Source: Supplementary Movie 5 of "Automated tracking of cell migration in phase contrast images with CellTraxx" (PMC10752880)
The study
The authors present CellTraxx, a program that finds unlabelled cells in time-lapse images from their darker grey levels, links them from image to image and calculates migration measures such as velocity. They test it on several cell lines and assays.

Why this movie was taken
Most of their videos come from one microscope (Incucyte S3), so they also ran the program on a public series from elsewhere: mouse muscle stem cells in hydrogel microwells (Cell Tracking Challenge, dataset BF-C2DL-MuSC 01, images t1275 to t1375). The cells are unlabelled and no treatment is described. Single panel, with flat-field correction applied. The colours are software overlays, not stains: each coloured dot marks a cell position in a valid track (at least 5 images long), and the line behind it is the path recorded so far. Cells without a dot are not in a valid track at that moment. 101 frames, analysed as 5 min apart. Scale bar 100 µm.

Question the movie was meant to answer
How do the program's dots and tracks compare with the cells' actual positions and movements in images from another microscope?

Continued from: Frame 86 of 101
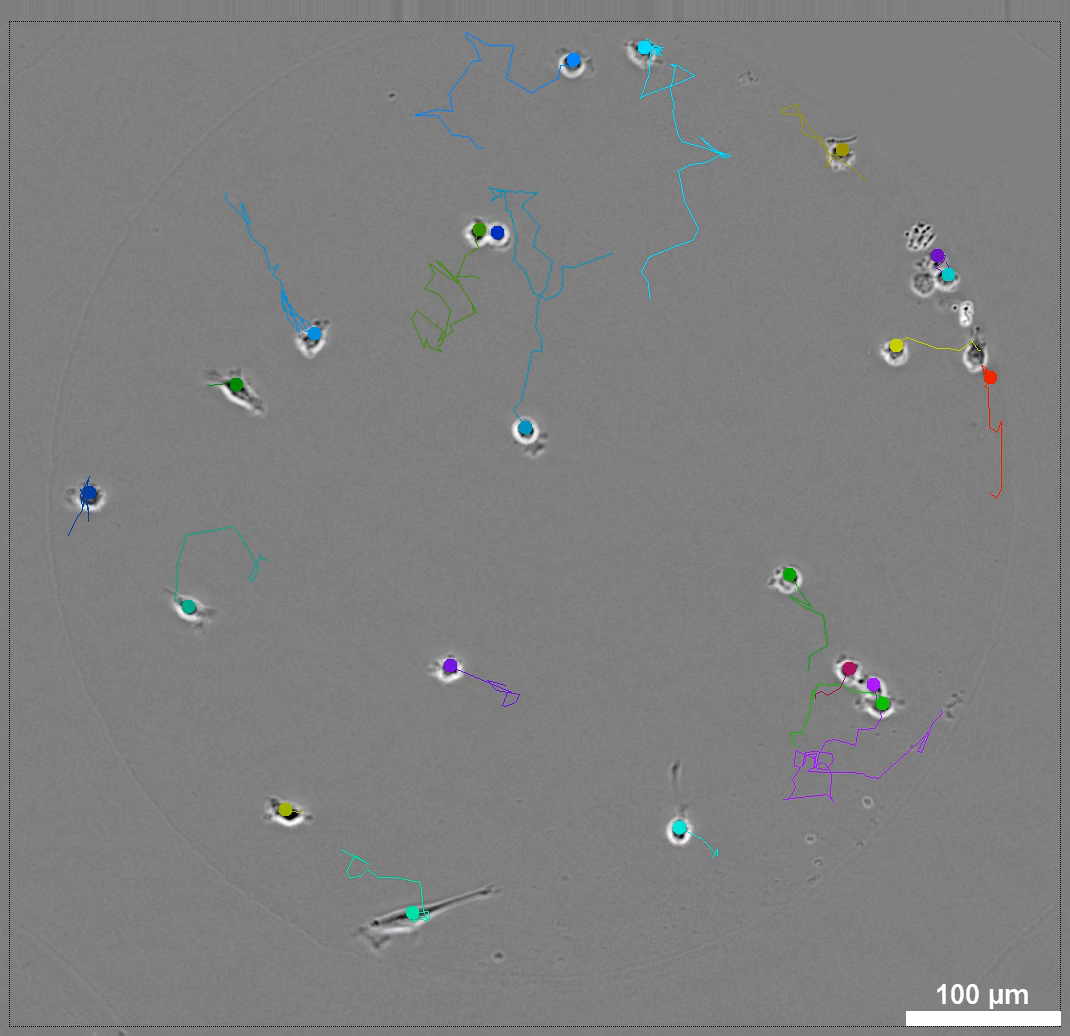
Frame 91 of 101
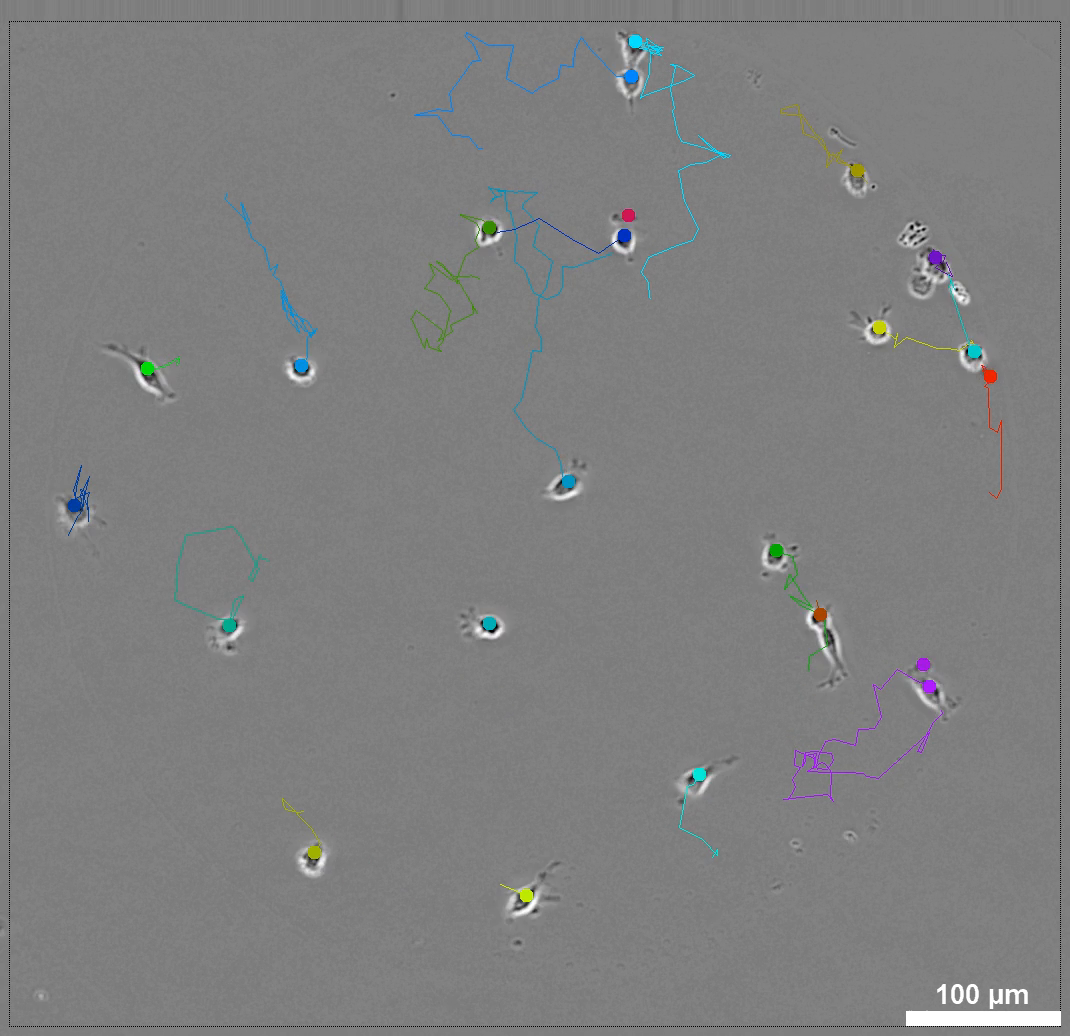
The central sisters finally come apart, nearly six hours after they formed. They put out processes and flatten within 5 min, part to about 50 µm in the next step, and end nearly 90 µm apart, crawling independently. That makes two complete cells, so failed cytokinesis is excluded. Most likely they kept adhering to each other until they gripped the floor. In muscle stem cells on fibres, sisters can likewise stay associated for many hours (PMC3157006).

The lower-right trio loosens similarly: one cell pulls away, leaving an apparent pair drawn into a chain that ends in a flattened, branched tip. At the top, two cells crawl into contact, which is not a division.

The bottom spindle reaches about 120 µm, then collapses onto its right end within 5 min, probably as its left adhesions fail.

Both separated central cells keep their tracks, but the collapsed spindle takes a new identity. At the upper right, a cluster dot transfers to the rim cell, probably a linking swap, and one dot still marks bare substrate.

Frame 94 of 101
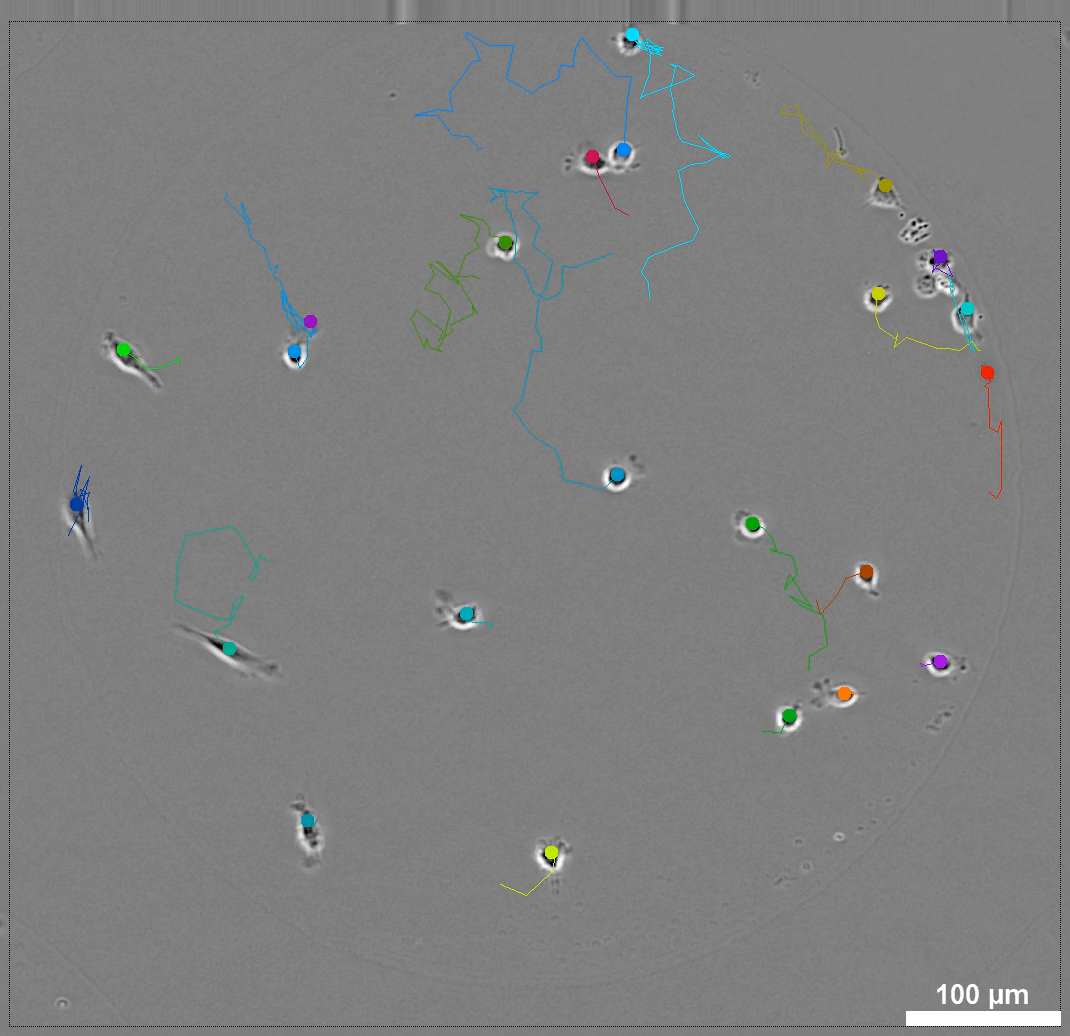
The cells from the two recent lower-right divisions finish scattering. The last joined pair snaps apart to about 50 µm within one 5-min step and rounds up, so whatever held them probably gave way under opposing traction; they end about 80 µm apart. The lower one now extends processes toward a neighbour that has crawled about 70 µm up to it, so new contacts form as old ones fail. The top pair also parts. Its lower cell crawls down to meet one of the separated central cells, which climbs about 55 µm; this is contact, not division.

The right-edge spindle snaps onto its upper end within 5 min, releasing its lower tip from beside a patch of dark debris that had lain there since before the cell arrived. The bottom cell's body follows its process, whereas a lower-left cell stretches to about 70 µm without travelling.

The climbing central cell, its neighbour-seeking counterpart at lower right and the right-edge cell all lose their paths to process dots. One dot still marks bare substrate.

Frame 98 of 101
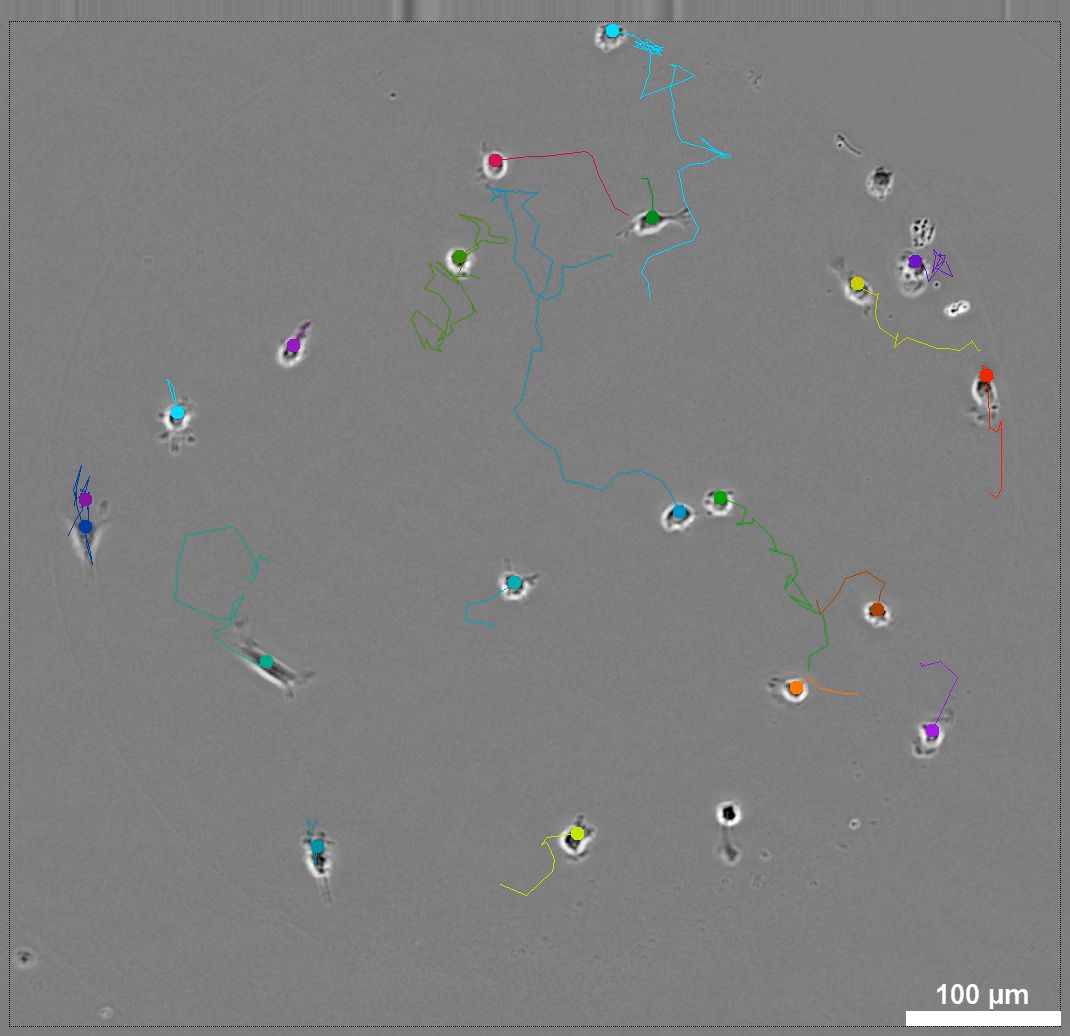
The cells are still migrating one by one, with no visible division. The lower-right cell best shows the cycle. It spreads from round to a branched spindle within 5 min, turns its main process downward, lengthens it over two more steps, then rounds up about 40 µm farther along, leaving a thin process ahead. Myosin probably pulled the body onto freshly adhered protrusions. It loses its dot after that jump, and too few images remain to start a valid track.

The upper-middle pair stretches end to end, then parts to about 65 µm within 5 min, so that contact was transient. Conversely, the crawling central cell and a lower-right neighbour, which extends a process toward it, end nearly touching.

At upper left, a stretched cell snaps onto its lower-right process, whose dot replaces its old track. At the right edge, a cell crawls about 50 µm along the rim and passes beneath the bare-substrate dot. The dot shifts only a few micrometres, so the cell has lost its own track without gaining a real one.

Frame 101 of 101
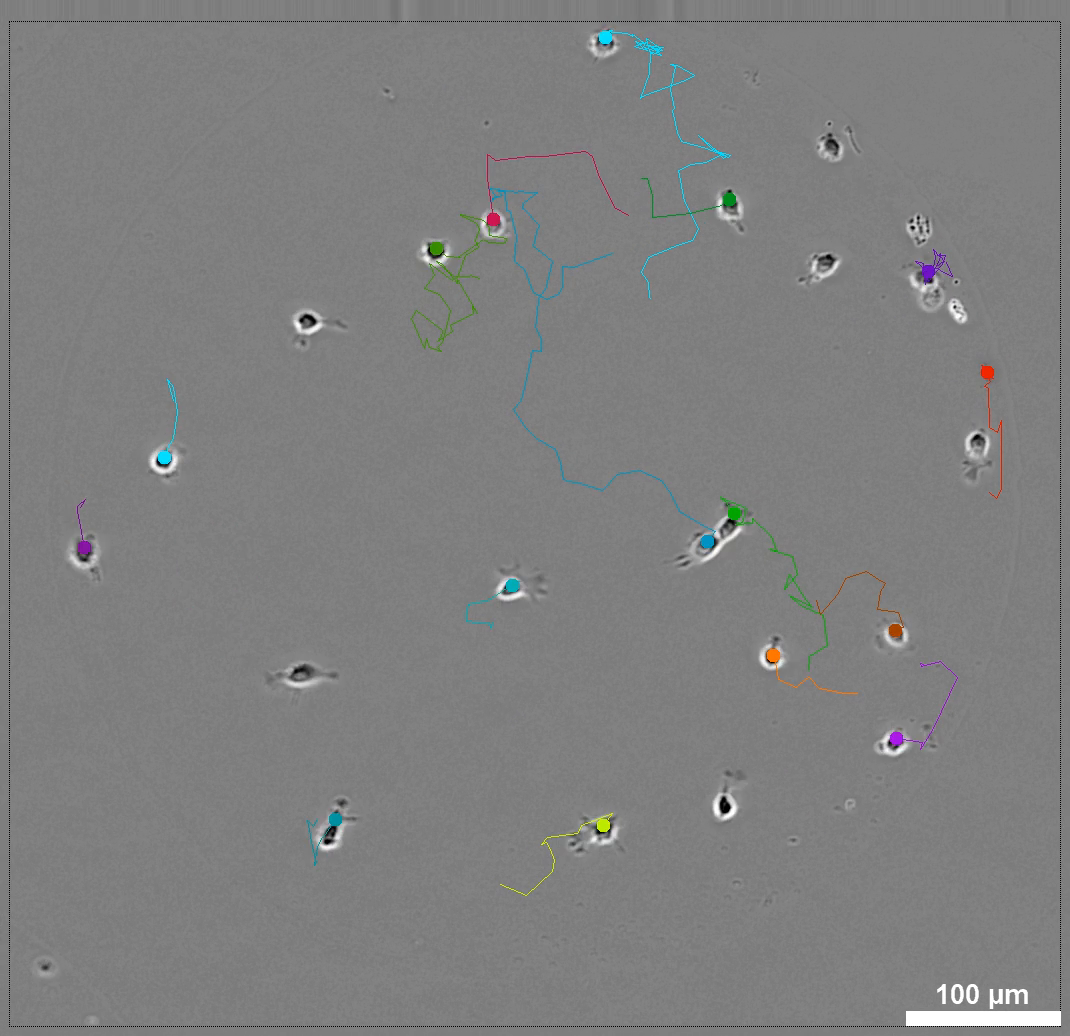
The stem cells finish as they have lived throughout, crawling, touching and changing direction, with no visible division. The crawling central cell meets its lower-right neighbour within 5 min, looks merged into one body, then draws out with it into a two-bodied chain, its processes facing away from the neighbour. This is adhesion under opposing traction, and without its history would pass for cytokinesis. Near the bottom, the undotted cell moves about 17 µm along its downward process, then extends a new one upward and returns, so its polarity is easily reversed.

Upper-middle cells follow their processes: one crawls about 50 µm rightward, another about 40 µm down, and both keep their tracks. The stretched lower-left cell shortens, losing its dot.

At the right edge, the cell crawls on without a track, while the dot it passed stays fixed on bare substrate. Overall, dots follow compact bodies well, but processes, rapid retraction and background break or falsify paths.

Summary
These mouse muscle stem cells live mostly as separate, motile cells that also divide, and at least one cell appears at the top edge, so numbers rise from 15 to about 22 in 500 min. Their crawling follows a cycle of extending processes, stretching, releasing one end and rounding up, probably through actin protrusion, adhesion and myosin contraction. For example, the bottom spindle reached about 120 µm, then collapsed onto one end within 5 min (by about 450 min).

Six apparent divisions are visible. The top cell splits in the first 5 min and its daughters part about 40 min later. The central cell divides at about 85 min, but its daughters stay together, tumbling as a pair, until about 435 min. An upper-middle cell probably divides by about 180 min, and its daughters pull apart by 205 min. A lower-right cell divides at about 235 min, and its daughters separate by 290 min. Two further lower-right cells, unrelated neighbours, divide at about 335 and 360 min; their four daughters form a chain before scattering. Other cells touch and part, without visible fusion.

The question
The movie answers this partly. Dots agree well with compact, isolated bodies and can follow them far: in frames 86 and 101, one path continues through a long migration toward the lower right. Agreement is poorer when shape changes. Frame 61 shows extra dots on processes, which often took over a cell's identity, so its old path ended. Touching cells were merged or swapped (frames 42, 68), and dots marked bare substrate (frames 61, 101). Frames 1 and 101 contain clear cells without dots, though the five-image rule explains some. Fast retraction and dot transfers can therefore distort velocity. Without manual tracks, the movie cannot give an error rate.

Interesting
1. Sister separation took about 25 min in one pair, 40–55 min in two others, and nearly 6 h in the central pair (frames 18–88). This could mean prolonged cell–cell adhesion or delayed abscission. Confidence in the timing is high, in the cause low. On muscle fibres, sisters often stay associated, some for 23 h or more, especially after divisions perpendicular to the fibre surface (PMC3157006). Midbody and cadherin reporters at 1-min intervals would distinguish these.

2. One upper-middle cell moved about 75 µm in roughly 40 min with a compact body and only short processes (frames 78–86). It might switch to weakly adhesive or bleb-driven crawling. I am confident of the movement, not the mechanism, and longer, brief processes could fall between images. Fast actin imaging with Arp2/3 or ROCK inhibitors would test it.

3. Stretched cells repeatedly snapped onto one end within 5 min, and the end that held often set where the body went next. Adhesion failure may therefore help choose direction. The snapping is clear, the cause is not, because a stronger new front would look the same. Traction microscopy with a paxillin reporter would test it.

